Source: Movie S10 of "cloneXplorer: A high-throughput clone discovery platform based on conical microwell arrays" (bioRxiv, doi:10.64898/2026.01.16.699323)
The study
The authors build an instrument that images cells in arrays of conical microwells over days and picks chosen clones. They test it on cell growth, reporter activation and cytokine secretion by T cells.

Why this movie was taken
It is part of the benchmarking of the cytokine assay. OT-1 mouse T cells, whose receptor recognises an ovalbumin peptide, share microwells with MC38 mouse colon cancer cells overexpressing ovalbumin (MC38-ova). Cells are loaded at random, so microwells differ in content. Anti-IFN-γ capture antibody coats the microwell surfaces; a fluorescent (PE) anti-IFN-γ detection antibody stays in the medium, with no washing. Greyscale fluorescence therefore reports IFN-γ captured on the walls, not the cells themselves. Single panel, wide-field, 5X objective, viewed along the microwell axis; microwells are 65 µm wide at the bottom, 130 µm centre to centre. About 4 h between images; printed clock 2.2 to 51.1 hrs. The scale bar label, partly cut off, appears to read 200 µm.

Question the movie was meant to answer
Does the IFN-γ signal in individual microwells change over time, and if so when, where and how does it differ between microwells?

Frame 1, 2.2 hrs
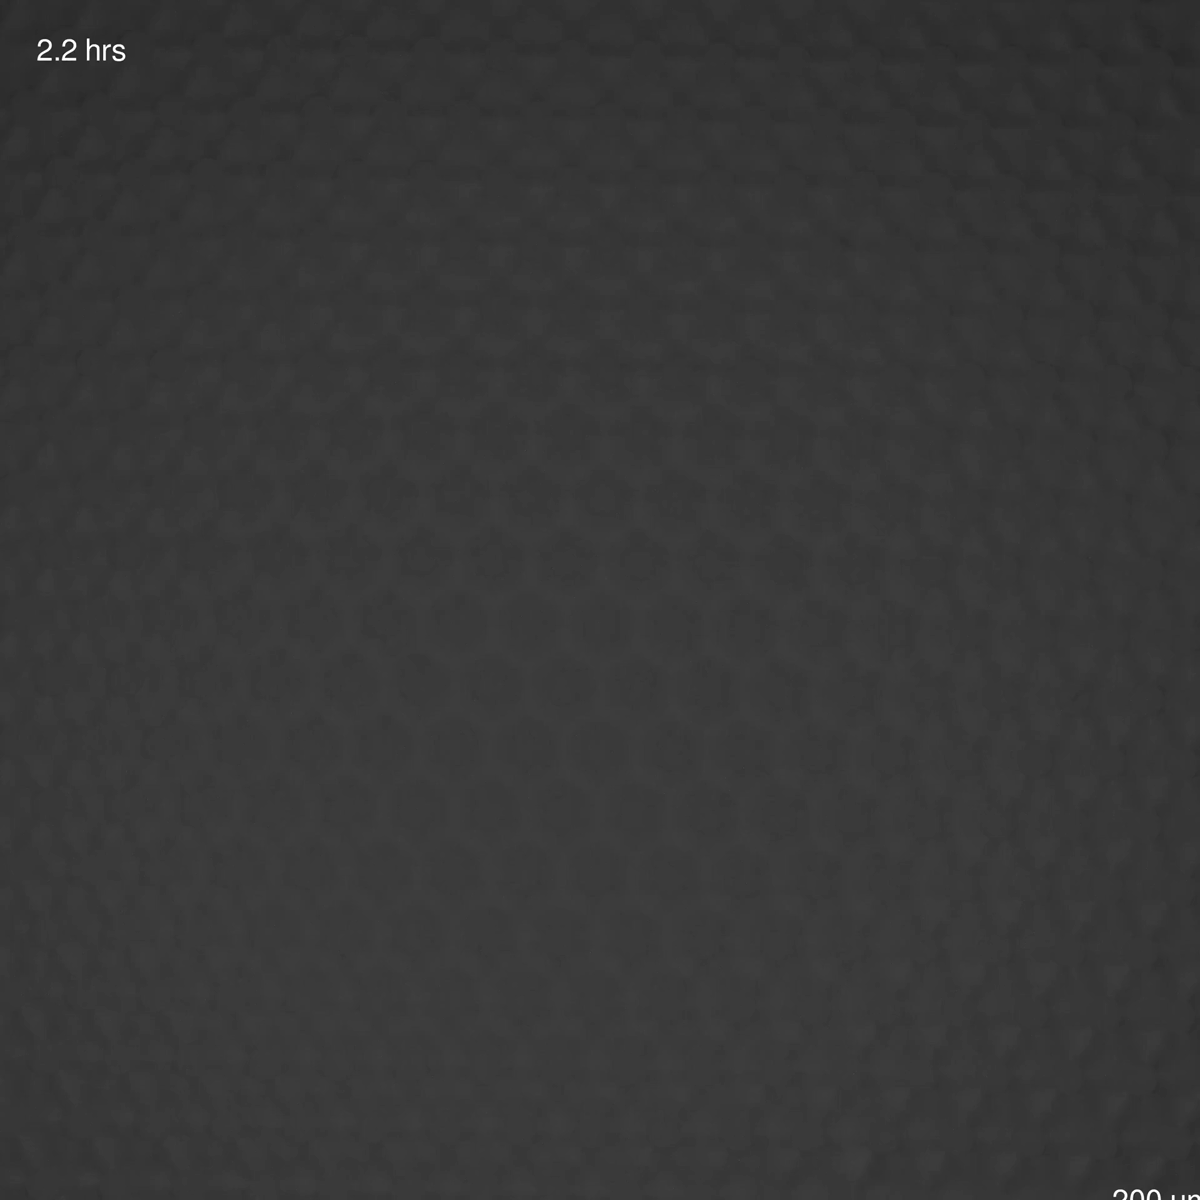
Each microwell is a small closed encounter between OT-1 CD8 T cells and ovalbumin-expressing MC38 tumour cells, with partners and numbers set by chance. From other work, MC38 cells cut ovalbumin into peptides and display SIINFEKL on the MHC class I molecule H-2Kb. An OT-1 receptor that binds it triggers calcium, NFAT and MAP-kinase signalling, which drives transcription of the IFN-γ gene and then secretion. Secreted IFN-γ can act back on the tumour cells, raising their MHC class I. Here, some of it should instead be caught by antibody on the walls, where the PE detection antibody completes a sandwich. The signal is therefore a local, accumulating record of secretion, and the experiment asks which wells secrete, and when.

At 2.2 h no microwell stands out: the array shows only a faint, regular honeycomb over an even background, probably unbound PE antibody in the medium plus the wells' optics. Captured IFN-γ is thus below detection everywhere. T cells may still be finding targets, making the cytokine, or secreting too little to register; previously activated T cells can begin within hours. The cells themselves are invisible in this channel, so I cannot tell which wells hold both partners. This even baseline is what later wells can be judged against.

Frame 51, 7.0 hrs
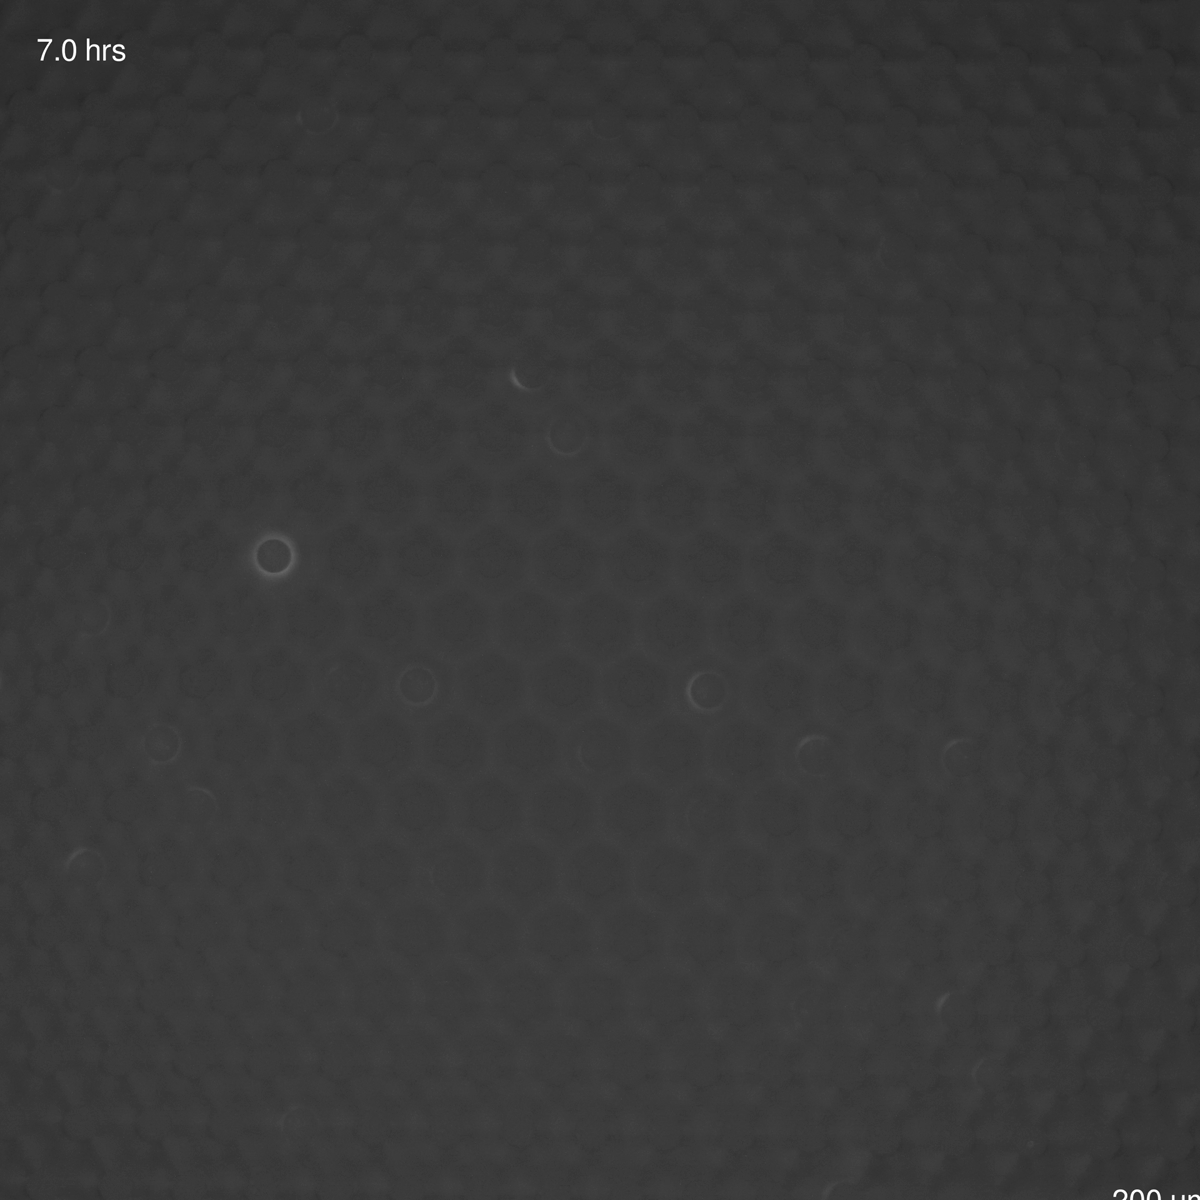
A small set of microwells has now begun secreting. Between about 3 and 7 h, OT-1 cells in about fifteen of some 300 wells released enough IFN-γ for the walls to register it clearly, with a few more at the limit of detection, while most remain at baseline. In the same study, OT-1 cells alone or with MC38 cells lacking ovalbumin stay dark, so these signals report a response to antigen. The delay fits the time needed to find a target, transcribe the gene and build up captured cytokine, though the imaging gap hides each well's exact onset.

Capture begins unevenly. One well already has a strong complete ring at the foot of its wall, a few have faint rings, and many others only an arc on one side. IFN-γ should diffuse across a well within a minute or so, so an arc suggests that the antibody traps it close to a secreting T cell resting against that wall. The full ring probably reflects greater output, several secretors or a T cell that moved. Dark neighbours around the brightest well suggest little cytokine escapes. Silent wells may lack a partner, meet a target showing too little peptide, or simply be slower.

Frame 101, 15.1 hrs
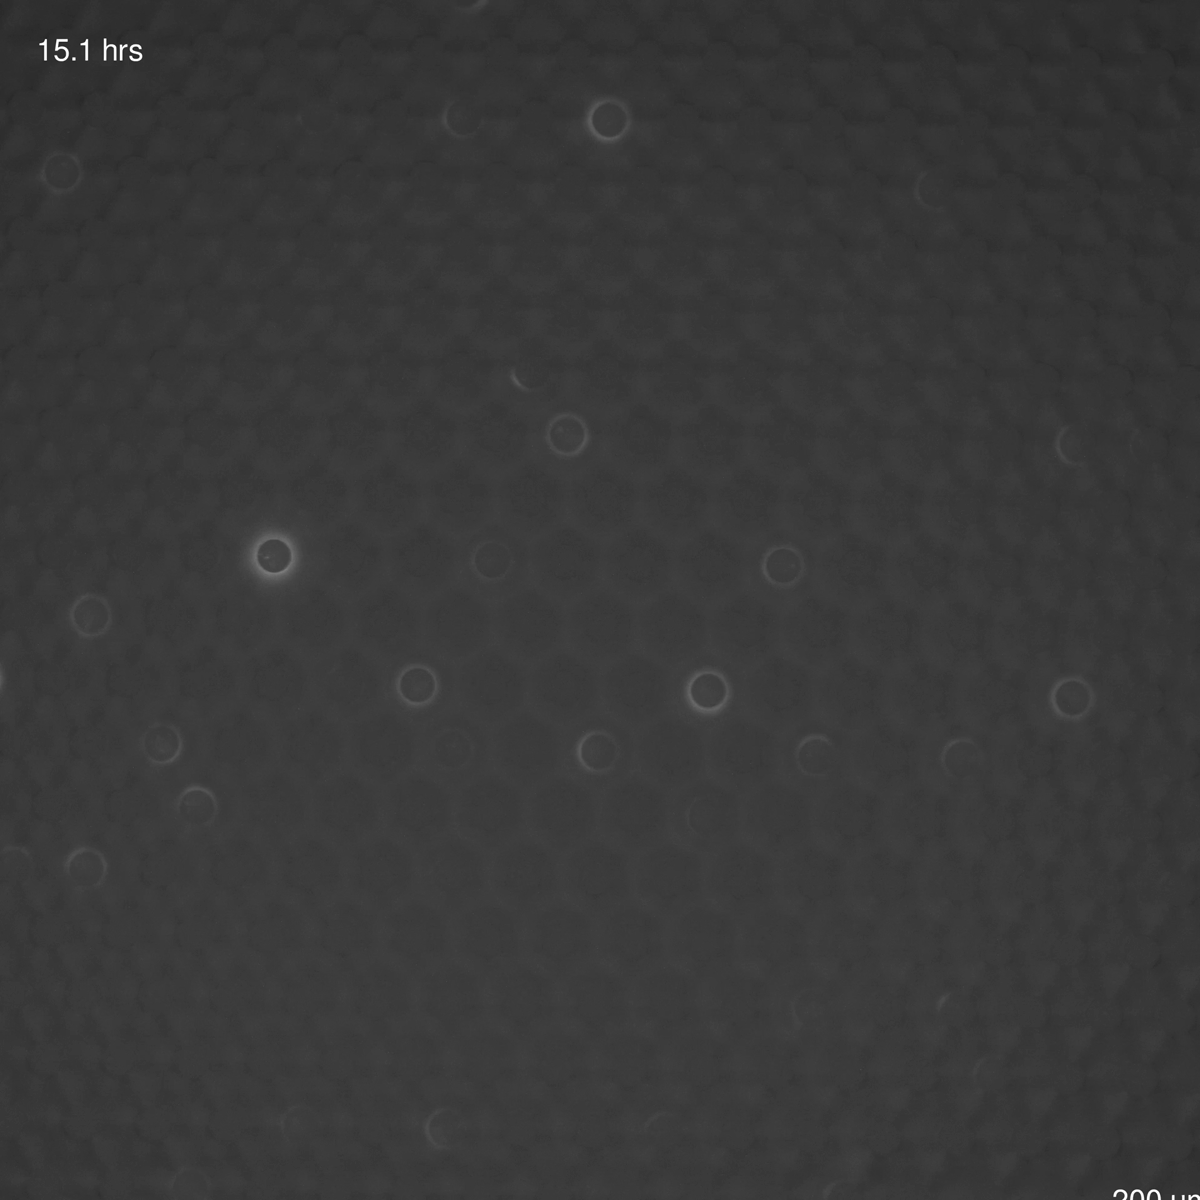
The OT-1 population is being recruited well by well: roughly twice as many microwells now hold captured IFN-γ as at 7 h, about thirty of some 300, though most remain silent. Onset is staggered. One well went from barely detectable to a strong ring by 15 h, and others appeared only after 11 h, probably reflecting chance differences in target contact, displayed peptide and T-cell readiness.

Secretors also differ in course. The earliest well brightened before 11 h, then stayed level at the foot and farther up its wall alike, so its T cells have probably slowed or paused. Several arcs closed into rings, as expected if nearby antibody saturates and cytokine spreads, or if the T cell moves. The sharpest arc never extended and has lost about a fifth of its signal since 7 h, suggesting secretion stopped early and the bound signal is slowly eroding. Some late wells began as faint complete rings, so my earlier link between a full ring and high output is too simple; secretor position probably matters too. Specks on the floors of the brightest well and some other lit wells, but hardly any silent ones, are probably cells that have bound IFN-γ or catch the ring's light.

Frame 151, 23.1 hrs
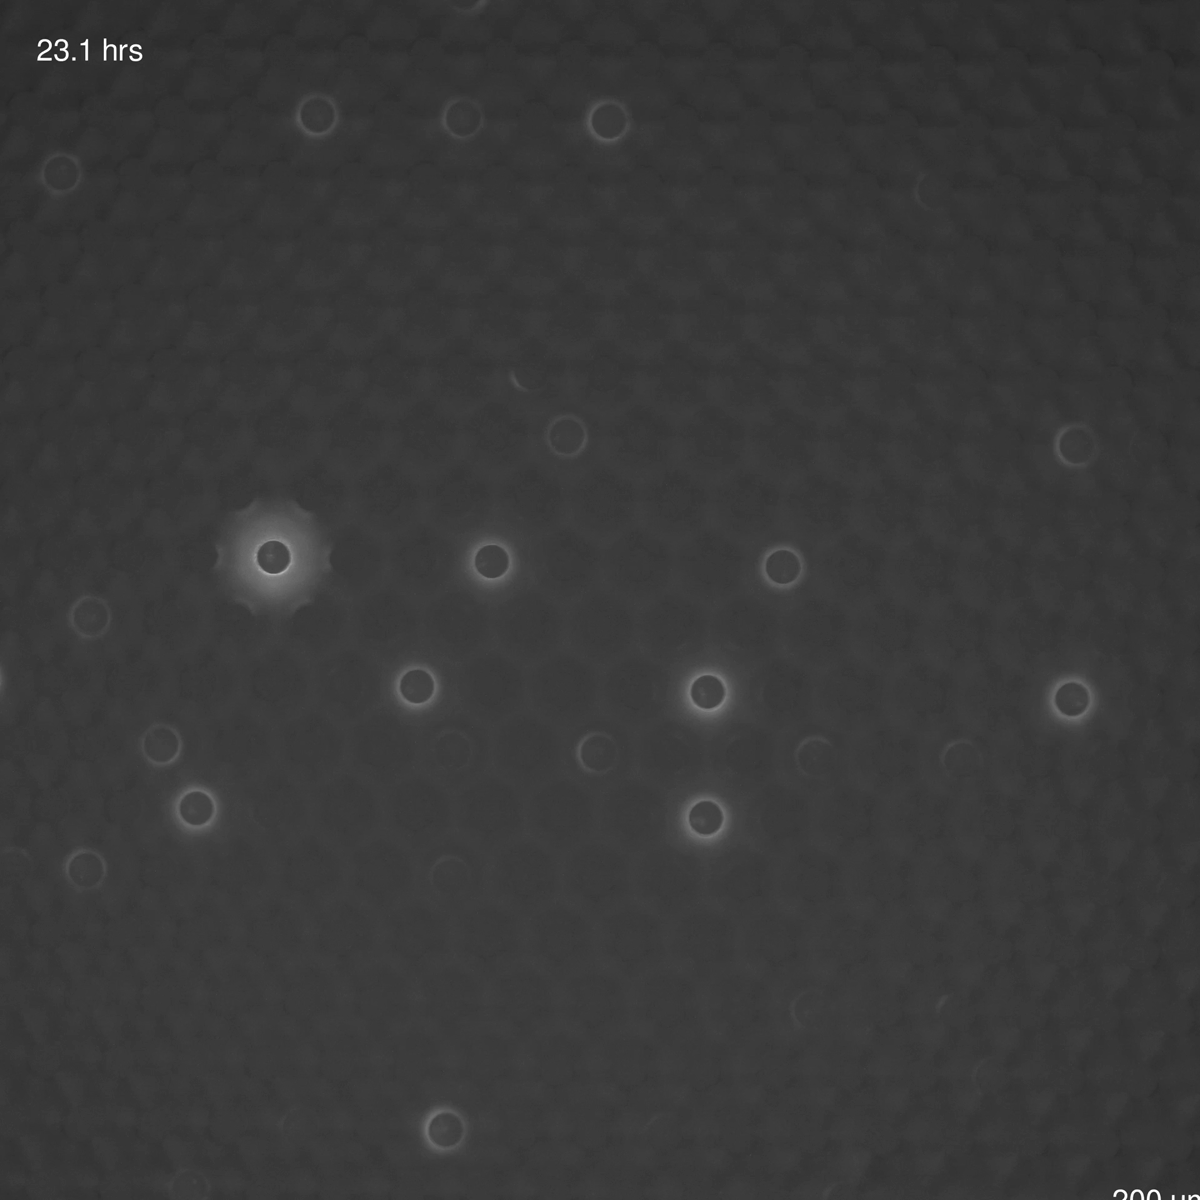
A subset of OT-1 wells is now accumulating IFN-γ quickly, while few new wells join. One faint ring at 15 h was strong by 19 h and then levelled off; another well went from a trace to a ring by 19 h and strong by 23 h, and an arc elsewhere closed and surged mainly after 19 h. Renewed target contact, T-cell division or IFN-γ-raised MHC class I could drive these bursts. Faint arcs that stay fixed and slowly dim fit brief or weak secretion.

The earliest well has resumed. Its foot ring, level from 11 to 15 h, rose about 60% by 23 h, so the antibody there was not yet full and the plateau was more likely a lull in secretion. Captured signal also spread outward, mostly after 19 h, reaching the floor edges of all six neighbours. The wall above gained several-fold, much faster than the foot, so basal capture sites are probably filling now, with cytokine binding farther up the cone and spilling over the rim onto neighbours' facing walls, though light scattered from the bright well could contribute. The dark neighbours noted earlier thus did not prove lasting confinement.

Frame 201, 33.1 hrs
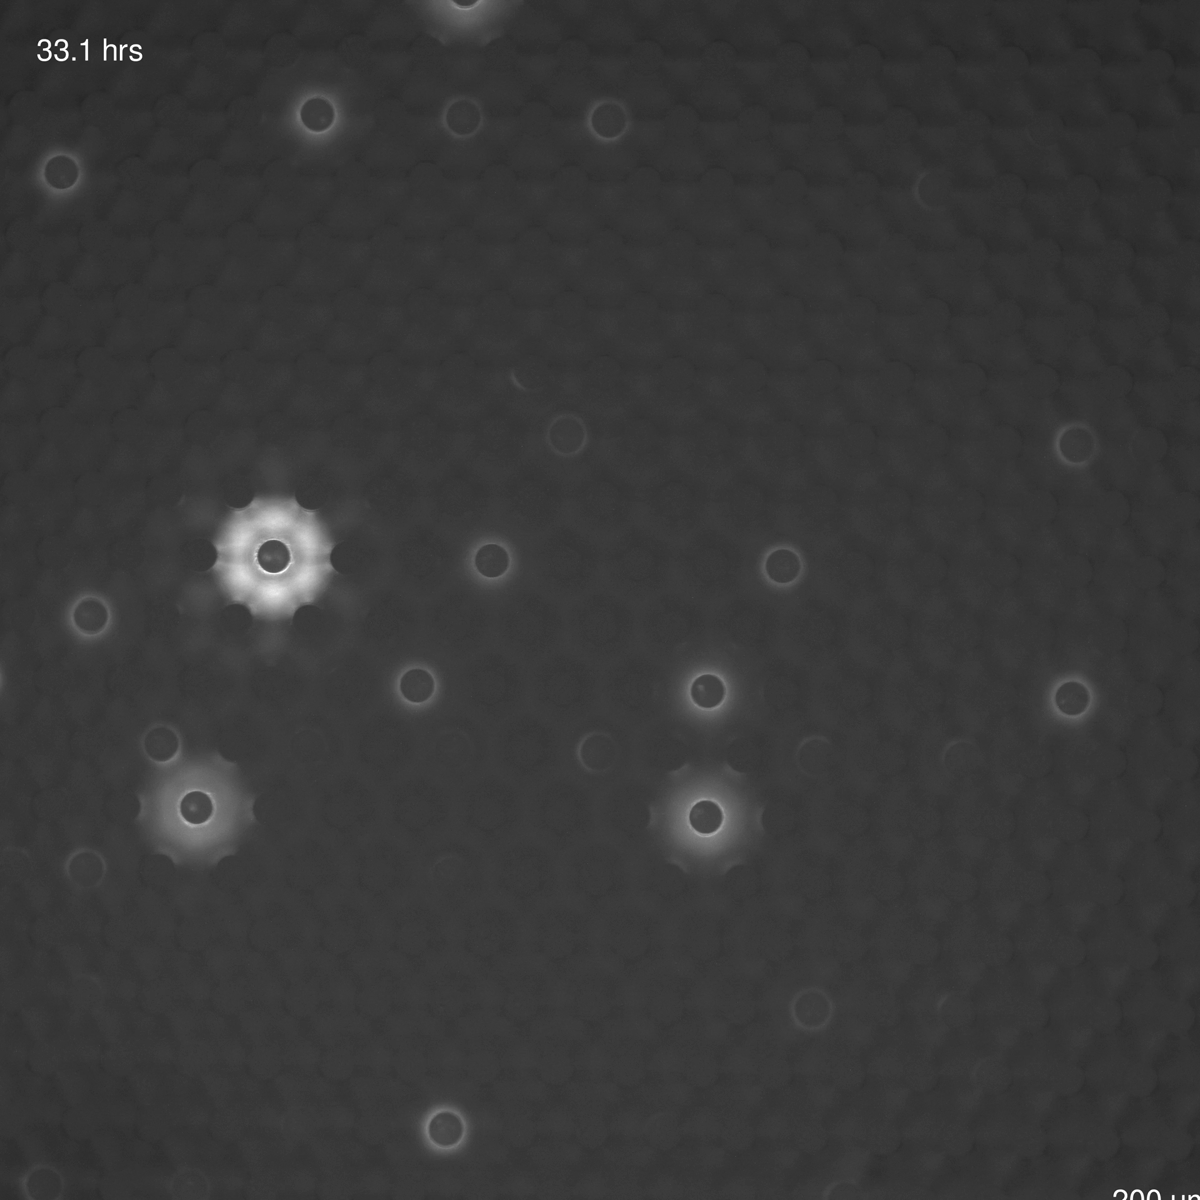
The strongest OT-1 wells keep secreting well past a day while others stall, so the spread between wells widens. In the earliest well, IFN-γ on the upper walls and the neighbours' facing walls rises by 27 h and again by 33 h, when it outshines the foot, with faint patches now beyond. Two wells that had only rings at 23 h follow the same course, with haloes by 27 h that reach their neighbours' floors by 33 h; a well cut by the field's edge also has a halo. This outward order supports basal saturation and then overflow, probably driven by sustained contact or T-cell division.

Many other signals stay compact and, after 27 h, dim together: strong rings, faint rings and old arcs alike mostly lose about 10% by 33 h. A loss so similar across wells points to a shared process, such as bleaching of the bound PE or slow release, rather than to events in each well. Those T cells have probably stopped adding cytokine, perhaps after killing their targets. A few weak wells strengthen late: one arc closes into a ring, and a faint ring near the earliest well roughly doubles, both after 27 h. One ring next to a halo brightens on the facing side, possibly spillover.

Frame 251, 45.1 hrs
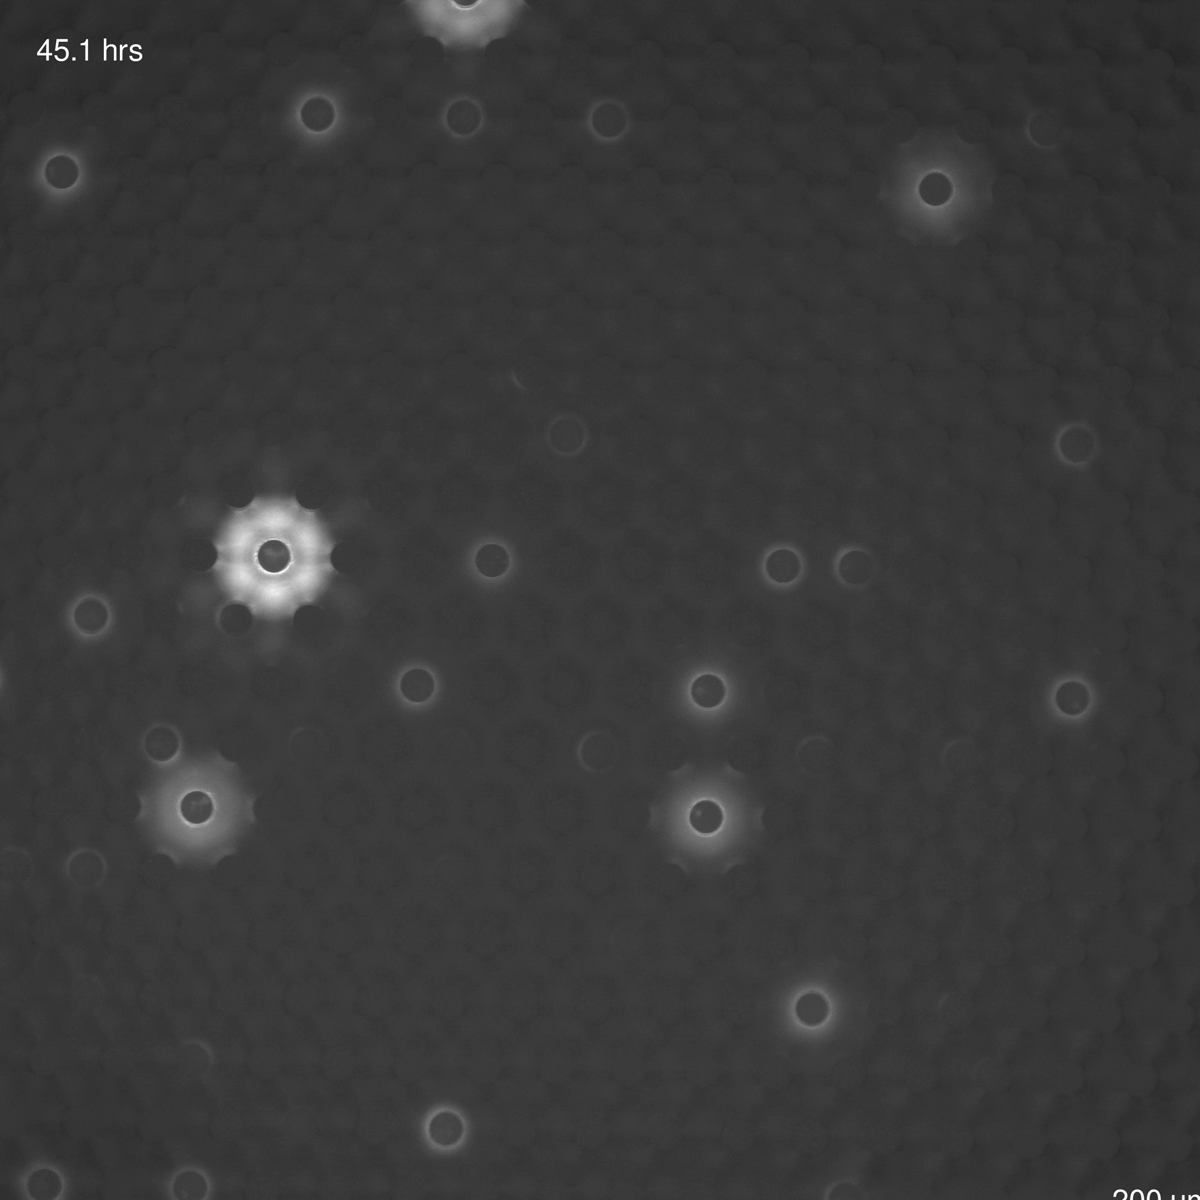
A few late OT-1 wells have switched to high output while the early leaders level off. One well with only a faint arc at 33 h had a complete ring by 39 h, and by 45 h captured IFN-γ had spread up its walls to neighbouring floor edges, its ring signal up about ninefold. A second faint ring strengthened all round about fourfold and is gaining a halo. Such delayed bursts could follow a late target encounter, T-cell division or more antigen from growing tumour cells. Thus a faint arc need not mean that secretion has ended, as I suggested at 23 h.

Recruitment also continues: an arc next to an established compact ring appeared by 39 h, and a neighbour of the brightest well gained signal after 39 h, including on its far wall, favouring its own secretor over spillover alone.

Rings that gain nothing keep losing about 5 to 10% between images, so a level signal implies some continued capture. The brightest well rises about 10% by 39 h and then holds, so it is probably still secreting enough to offset the loss. Of the two later haloed wells, one also holds, while the other holds to 39 h and then declines at the shared rate, as if its secretion has nearly stopped. The halo at the field's edge grows mainly before 39 h.

